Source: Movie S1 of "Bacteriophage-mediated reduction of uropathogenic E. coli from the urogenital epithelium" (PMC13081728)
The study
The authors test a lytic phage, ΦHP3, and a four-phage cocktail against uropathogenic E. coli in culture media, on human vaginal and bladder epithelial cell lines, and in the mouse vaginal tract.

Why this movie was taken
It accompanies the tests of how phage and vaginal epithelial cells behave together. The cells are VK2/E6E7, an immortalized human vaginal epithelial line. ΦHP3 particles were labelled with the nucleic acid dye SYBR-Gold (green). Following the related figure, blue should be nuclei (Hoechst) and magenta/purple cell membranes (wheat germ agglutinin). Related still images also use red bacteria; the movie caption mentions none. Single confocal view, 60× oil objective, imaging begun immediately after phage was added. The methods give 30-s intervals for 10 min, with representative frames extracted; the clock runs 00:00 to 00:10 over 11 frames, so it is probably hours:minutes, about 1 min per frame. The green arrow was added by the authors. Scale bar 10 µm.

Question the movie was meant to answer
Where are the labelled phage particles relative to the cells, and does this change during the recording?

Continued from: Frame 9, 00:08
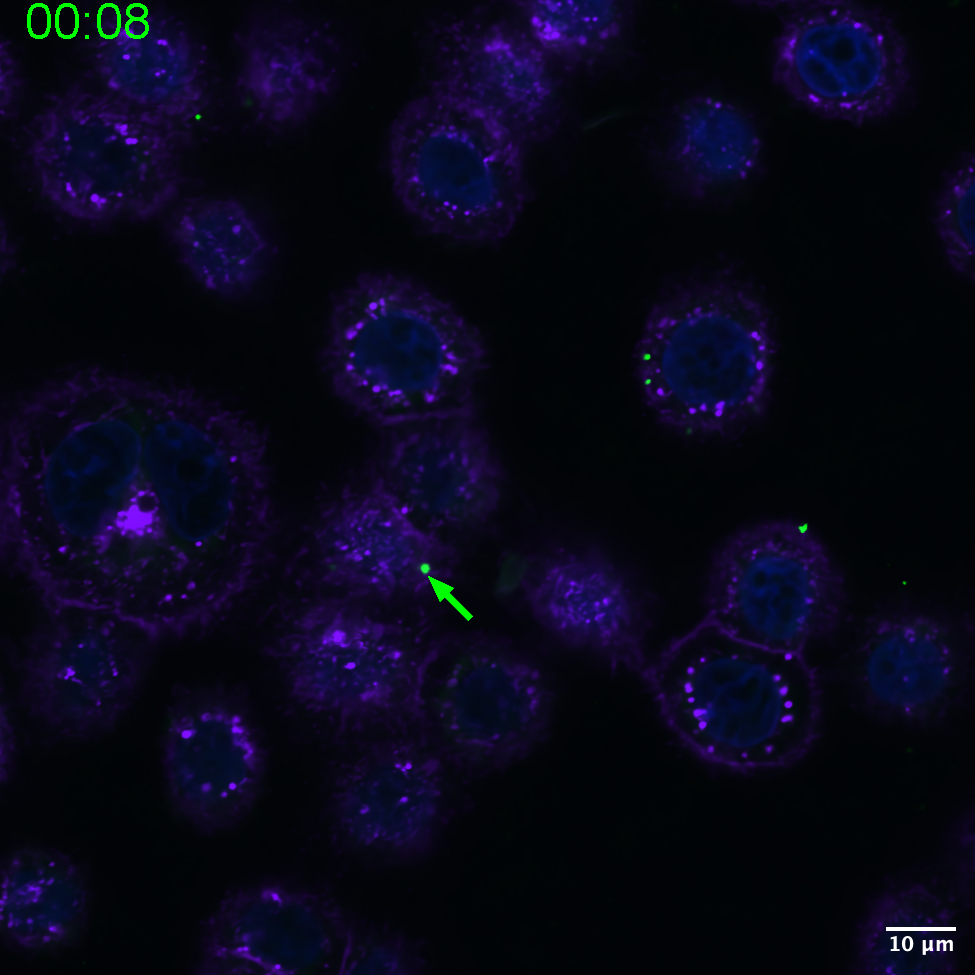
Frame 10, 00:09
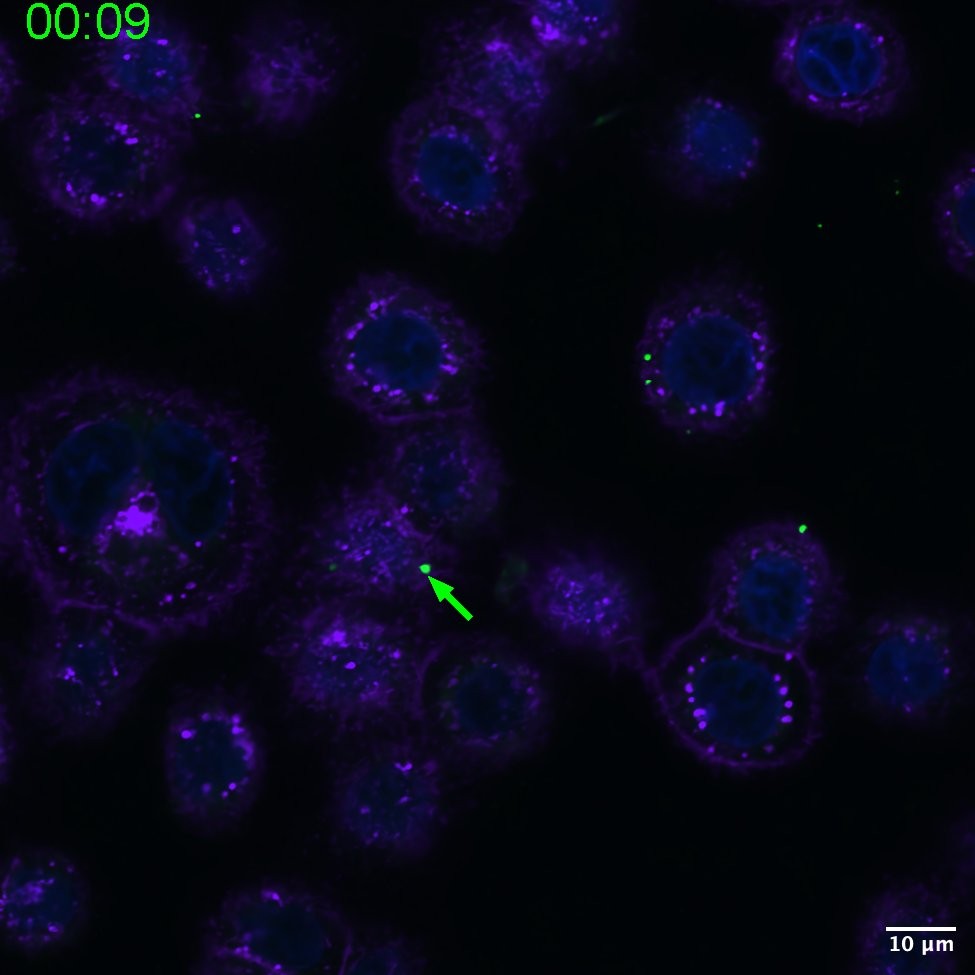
The arrowed cell has probably kept its second phage particle throughout: the faint trace on the side opposite the arrow has brightened again at the same site. This supports the deeper position I favoured last time, since a fresh arrival would be unlikely to land there repeatedly. The spot at the lower edge of the pair's cell has also sharpened in place, while the pair's lower member has become slightly smaller and dimmer. Such opposite changes within one cell fit particles held at different depths, with either the focus or the membrane shifting slightly.

The margin clump is smooth-edged again without turning or leaving its site. The arrowed particle is slightly elongated but has not moved inward. Two or more small spots have appeared in the medium and the earlier one has gone, so free phage continues to exchange. The streak away from the cells now carries a brighter spot, perhaps a particle caught on a fibre, or the fibre itself tilting through the plane.

The binucleate cell's vacuole remains rimmed with WGA puncta and free of phage signal, leaving membrane traffic and phage retention still visibly unconnected.

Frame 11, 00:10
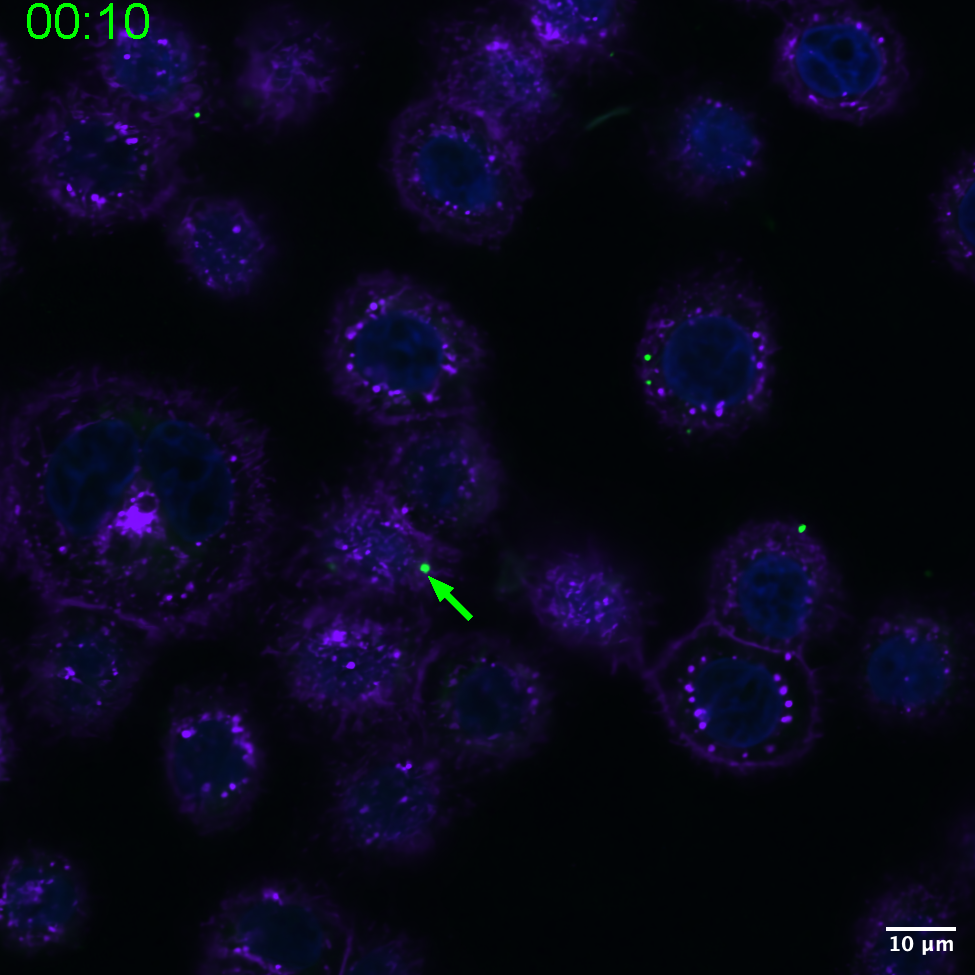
The VK2 cells end the recording with the same phage signal held at the same sites, so ten minutes show stable retention without visible inward transport. The arrowed particle is round again, the pair beside the nucleus is unmoved, and the margin clump is as oval as it was at the start and still anchored. The arrowed cell's second particle has dimmed again in place, fitting a held particle shifting in depth.

The cytoplasm is only about 4 µm deep where the pair lies, and both members are nearer the cell's outer edge (about 1.4 µm) than the nucleus (2 to 3 µm), so their position is no strong hint of entry. The particle among another cell's thin protrusions has also stayed, within about half a micrometre. Retention thus extends to the outermost surface of the cells, while no compact spot clear of cells has stayed from one frame to the next.

Free spots have exchanged again. The streak now appears as a curved strand 7 to 8 µm long, supporting a fibre. The binucleate cell's vacuole still lacks phage signal. Surface adhesion is the simplest reading; stationary vesicles remain possible without depth information or a surface-quenching test.

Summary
VK2 vaginal epithelial cells are not hosts for ΦHP3, so phage can associate with them only by nonspecific adhesion or through their own membrane traffic. The cells retained a small set of labelled particles. At 00:00 seven SYBR-Gold spots were already with four cells: the arrowed particle and a dimmer one on the same cell, a pair and a third spot on another, a clump on the outer margin of a third, and one among the thin protrusions of a fourth. All were still at their sites, within about half a micrometre, at 00:10. The dim ones faded and returned in place, probably by shifting in depth. A fainter eighth spot, on the opposite edge of the pair's cell, was distinct from 00:02 and came and went in place. Compact spots in the medium lasted only one frame each, as freely diffusing phage should. Small WGA-positive puncta rearranged while larger ones mostly stayed put, and a WGA-rimmed vacuole sat in the binucleate cell from the first frame; neither visibly carried phage.

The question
The movie answers this partly. Labelled particles are held at or near cell edges, with others passing through the medium. Their positions on cells do not visibly change: 00:00, 00:03, 00:05, 00:08 and 00:10 show the arrowed particle, the pair and the margin clump at the same sites, with no inward transport and no clear net accumulation. The companion movie of HTB-9 bladder cells is similar: more spots pass through the medium, yet the arrowed one stays at its cell's edge for all 15 frames. The margin clump looks surface-bound. The pair and the arrowed particle could be on the surface or in stationary vesicles: one plane cannot resolve depth, SYBR-Gold does not clearly overlap WGA puncta, and the cells' own larger WGA puncta are equally still. Surface retention is the simplest reading; uptake is neither shown nor excluded. Ten minutes is short beside the two hours used to image T4 uptake (PMC10602308), and the frame spacing is itself uncertain, since the companion clock runs to 00:14.

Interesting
Attachment did not clearly increase: seven cell-associated spots were present at 00:00 and at most one faint one was added, although free particles kept passing. Perhaps only aggregates stick, or binding sites are few. Confidence is moderate, with so few particles. Filtered versus aggregated phage, counted in z-stacks over hours, would test this.

The signal may not all be phage. All the cells carry weak SYBR-Gold-channel signal; free SYBR Gold can enter live cells and stain mitochondrial nucleoids (PMC6143240), and correlative electron microscopy of SYBR-Gold-labelled T4 in MDCK cells found fluorescent vesicles without visible phage (PMC5698557). A dye-only control and capsid-labelled phage would separate these.

A curved SYBR-Gold-channel strand, 7 to 8 µm long at 00:10 and carrying a brighter spot at 00:09, and an anchored haze near the arrowed cell may be extracellular DNA, which could trap phage. This is a guess; autofluorescent debris is possible. DNase treatment would distinguish them.

